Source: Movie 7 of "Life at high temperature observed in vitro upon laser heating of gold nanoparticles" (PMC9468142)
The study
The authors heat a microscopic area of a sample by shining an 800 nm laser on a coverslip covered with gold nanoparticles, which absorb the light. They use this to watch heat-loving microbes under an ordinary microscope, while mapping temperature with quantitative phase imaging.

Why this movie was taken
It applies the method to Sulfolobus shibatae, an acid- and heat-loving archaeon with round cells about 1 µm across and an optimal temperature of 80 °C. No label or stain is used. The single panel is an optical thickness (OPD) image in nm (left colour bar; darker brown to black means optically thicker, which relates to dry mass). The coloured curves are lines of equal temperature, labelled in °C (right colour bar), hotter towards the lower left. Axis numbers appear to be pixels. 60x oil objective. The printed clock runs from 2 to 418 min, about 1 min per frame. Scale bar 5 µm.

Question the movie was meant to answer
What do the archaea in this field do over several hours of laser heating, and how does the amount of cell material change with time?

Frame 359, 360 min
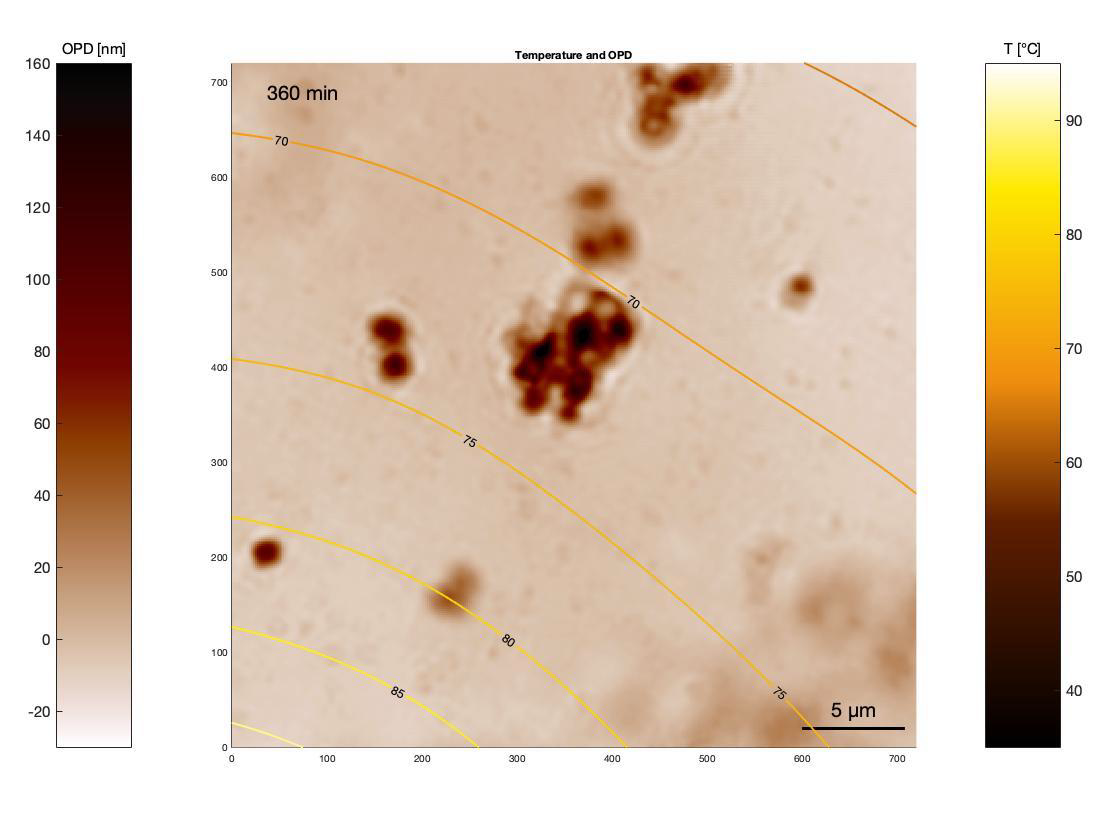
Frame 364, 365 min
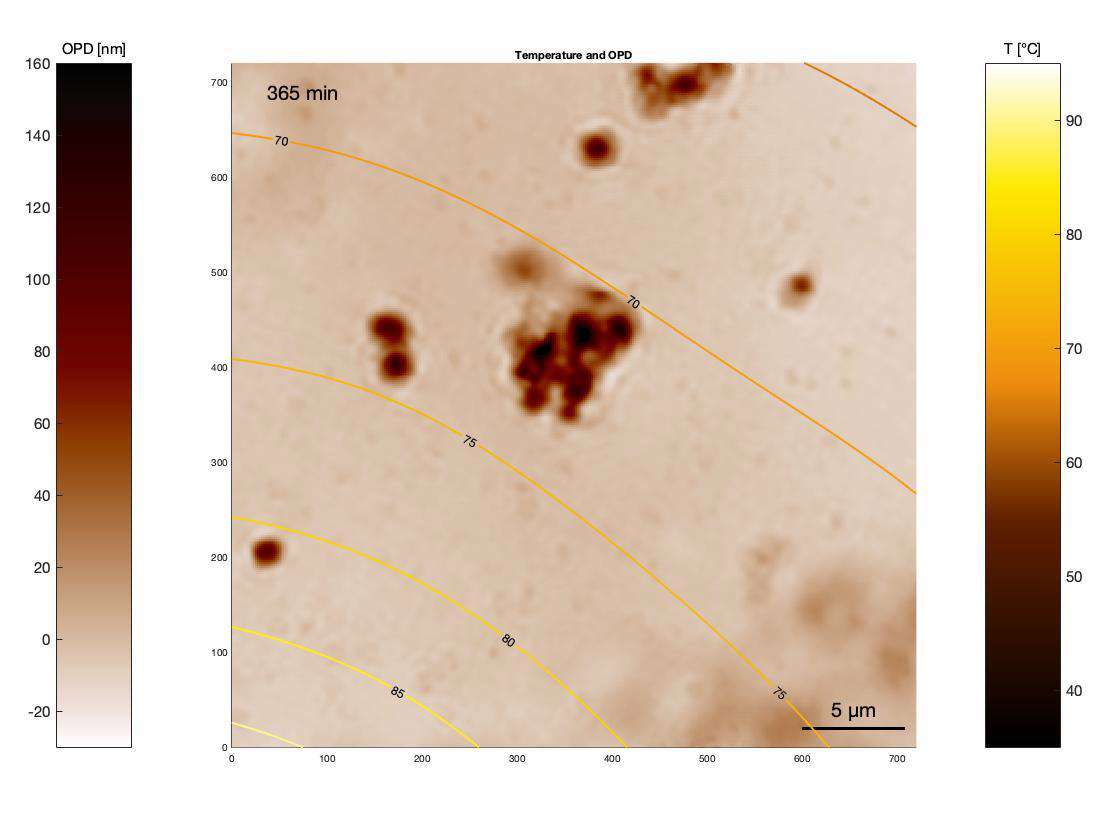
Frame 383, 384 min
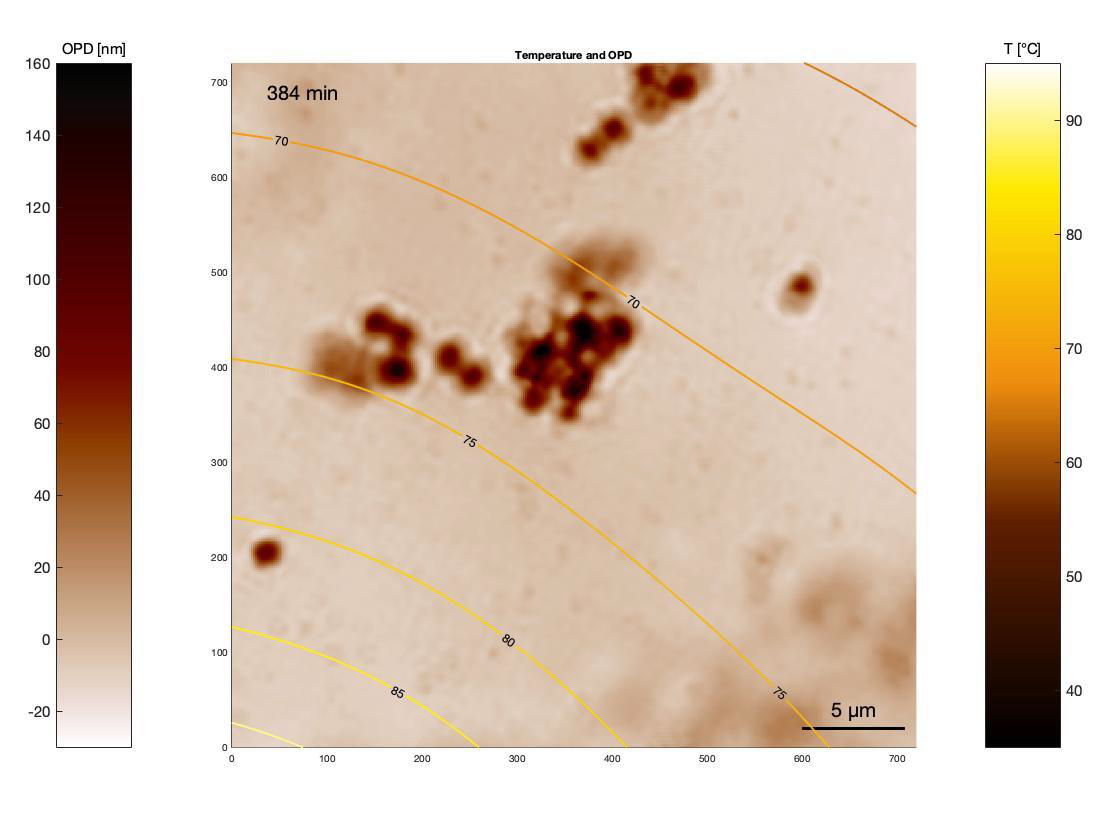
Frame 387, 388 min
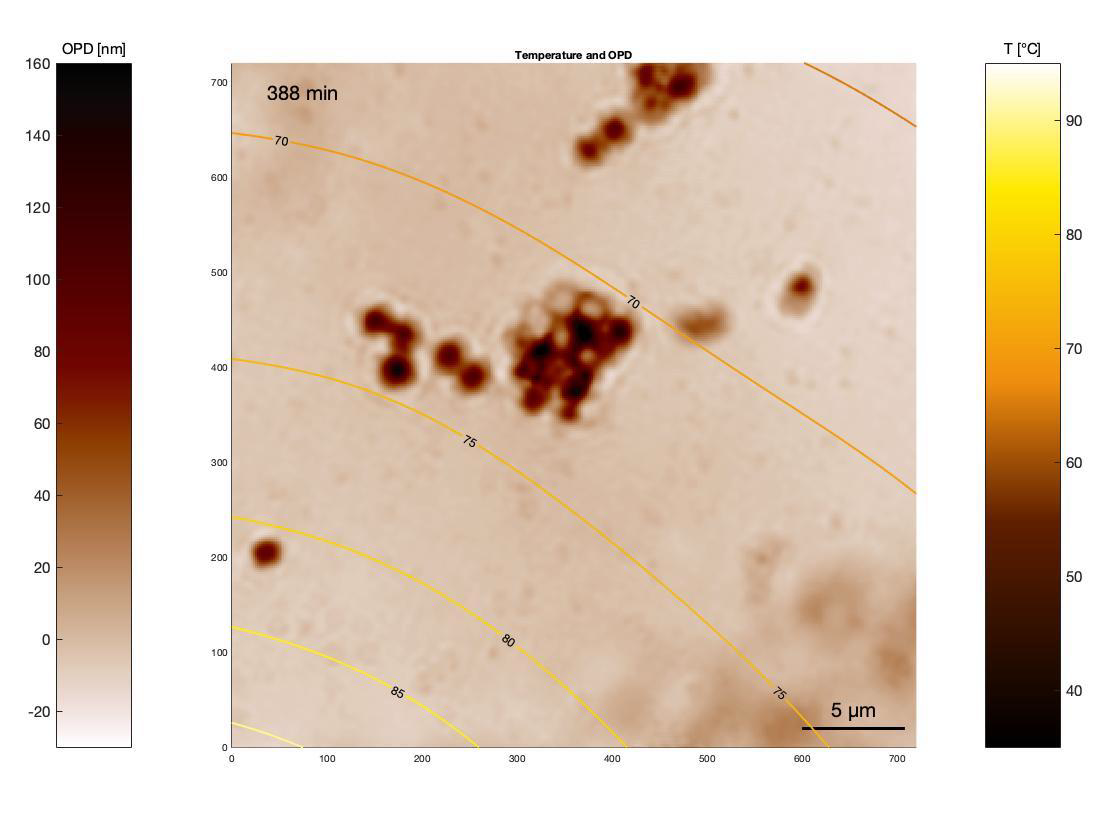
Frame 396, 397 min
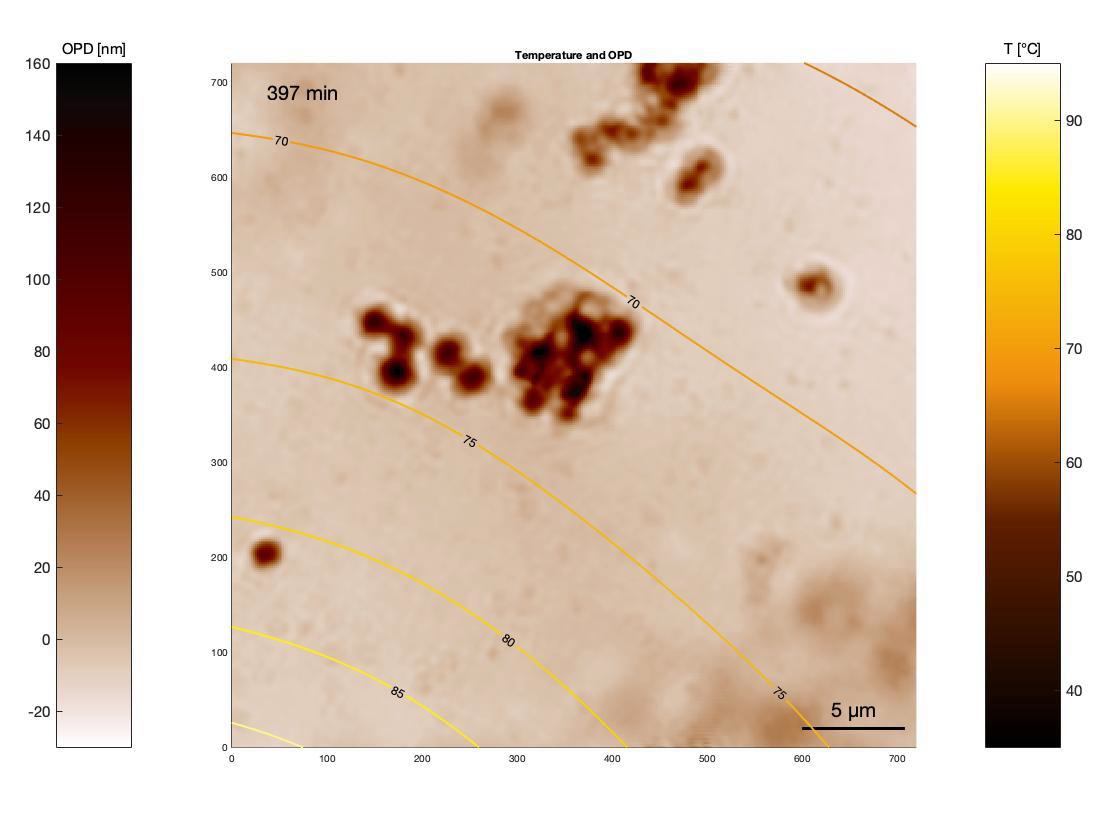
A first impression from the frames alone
The cell nearest the stated optimum gains nothing while cooler neighbours double. The frames show one sharp, round body that stays put from about 336 to 418 min with almost constant optical thickness (earlier notes: about -5%). In the same period, groups at about 67 and 74 °C gain material and open into more lobes. With an 80 °C optimum the opposite was expected. Inference: the cell may be dormant, damaged or dead, the local temperature may be higher than mapped, steep gradients or light near the hot zone may inhibit growth, or the surface optimum may differ from the bulk-culture optimum. It is a single cell that lost its partner soon after landing, so chance is a strong alternative.

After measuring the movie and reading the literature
One hottest archaeal cell did not grow
The only archaeon (1 of 1) that settled above 77 °C gained no material in 77 minutes while most newly landed cells at about 66-76 °C grew, but one cell cannot show whether heat, damage or chance stopped it.

What decides the meaning cannot be tested here: there is no second cell at 77-85 °C, no viability marker, no late temperature reading and no separation of light from heat. The observation stands; its cause does not follow.

A pair appears at the lower left in frame 335 and one member is gone by frame 340. The one that stays lies at a mapped 81 °C. From frames 342 to 417 its mass ends at 0.93 of the start with area unchanged; apertures give about -3 to -5 % per hour. Debris reads +7 ± 4 % per hour, so the loss is insecure, but the lack of gain is not. It is 1 of 1: no other object persisted above 77 °C in 417 frames, in a zone covering 21 % of the field.

Of nine cooler landing sites, eight rise clearly over their tracks and one is inconclusive. Settling could inflate early minutes, so I tested growth after 15 min: four of five testable sites still rise, and the fifth, at the upper edge, does not (0 ± 12 % per hour). The doublet at 73 °C gains at least 2.4-fold in 71 min. A 76 °C pair rises for the 16 frames it is seen. One object at 69 °C lost its partner and kept growing.

The first reader's contrast is too wide. The main cluster at about 72 °C gained nothing in the same window, as Fig. 7b also shows. The claim holds for recent landings, not for every cooler group.

Two readings are about equally good. Local heat or light may have stopped the cell: the culture came from 75 °C, the gradient is steep, and in this apparatus a 70 °C bacterium also shows slightly negative growth (Fig. S8). In S. acidocaldarius a shift to 86 °C cuts RNA and protein synthesis. These are analogies. Or the cell was already dead or dormant. A normal pause is possible too: in S. acidocaldarius most daughters detach at division, so the lost partner may be a sister.

The S. shibatae text, Fig. 7 and the movie descriptions do not mention this cell. No other movie has this species. The nearest result is the paper's own Fig. S8. What is new is one non-growing archaeal cell near its stated optimum: a small lead, not a finding about the optimum.

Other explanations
1. Dead, damaged or dormant on arrival, unrelated to temperature: about 40 %. For: steady, compact, no recovery in 77 min; with one cell, even a 5-10 % non-grower frequency suffices. Against: no clear non-grower among 9 cooler landing sites, though one is inconclusive and one stalls after 15 min.
2. Ordinary pause after division or release, or local depletion: about 8 %. In S. acidocaldarius 87.5 % of newborn daughters lose substrate attachment at scission, so the departing partner may be a sister. The main-cluster plateau shows that growth can stop here without 81 °C. Against a simple partner-loss effect: the 68.8 °C object lost a partner and went on at 105 ± 3 %/h, 1 of 1 such control.
3. Lower optimum for attached cells: about 5 %. Only one object exists above 77 °C, so there is no curve.
4. Measurement artefact: about 2 %. Against: no drift, no saturation, flat empty patch, three apertures agree, growth detected elsewhere. For: debris reads +7 ± 4 %/h, so the small loss could be instrumental; a true doubling could not be hidden.

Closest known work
Nearest: PMC9468142 (opened, source), Fig. S8. Same: same apparatus, hottest object flat to slightly falling beside cooler growers. Differs: a bacterium 5 °C above its optimum. What is left as new: one S. shibatae cell near its stated optimum, cause unknown.
PMC10653856 (opened): S. acidocaldarius 75 to 86 °C, RNA and protein synthesis fall, viable for 60 min. Same: hot-side slowdown in a relative. Differs: bulk, larger shift.
PMC8383144 (opened): S. acidocaldarius imaged at 75 °C with 1.1 °C across the field; most daughters detach at division. Same: attached single cells, partner loss. Differs: no gradient or mass.
PMC7372223 (opened): divisions became rare after 2 h of imaging; dye and constant light toxic beyond that. Differs: dyes, no gradient.
Five searches showed no paper with single-cell S. shibatae growth against temperature.

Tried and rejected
Partner loss alone as the cause (one control against it). Drift, saturation, isotherm masking. Settling into focus as the whole of the neighbours' gain: rejected for 4 of 5 testable sites, which still rise after 15 min; not rejected for the edge group or short tracks. A growth-temperature curve: impossible with 1 object above 77 °C. No P value, since landings are not independent. Corrected from my first report: the 'about 66 °C' control is at 68.8 °C, and its gain is 0.38 to 1.00 pg by aperture or 0.21 to 0.92 pg by threshold.

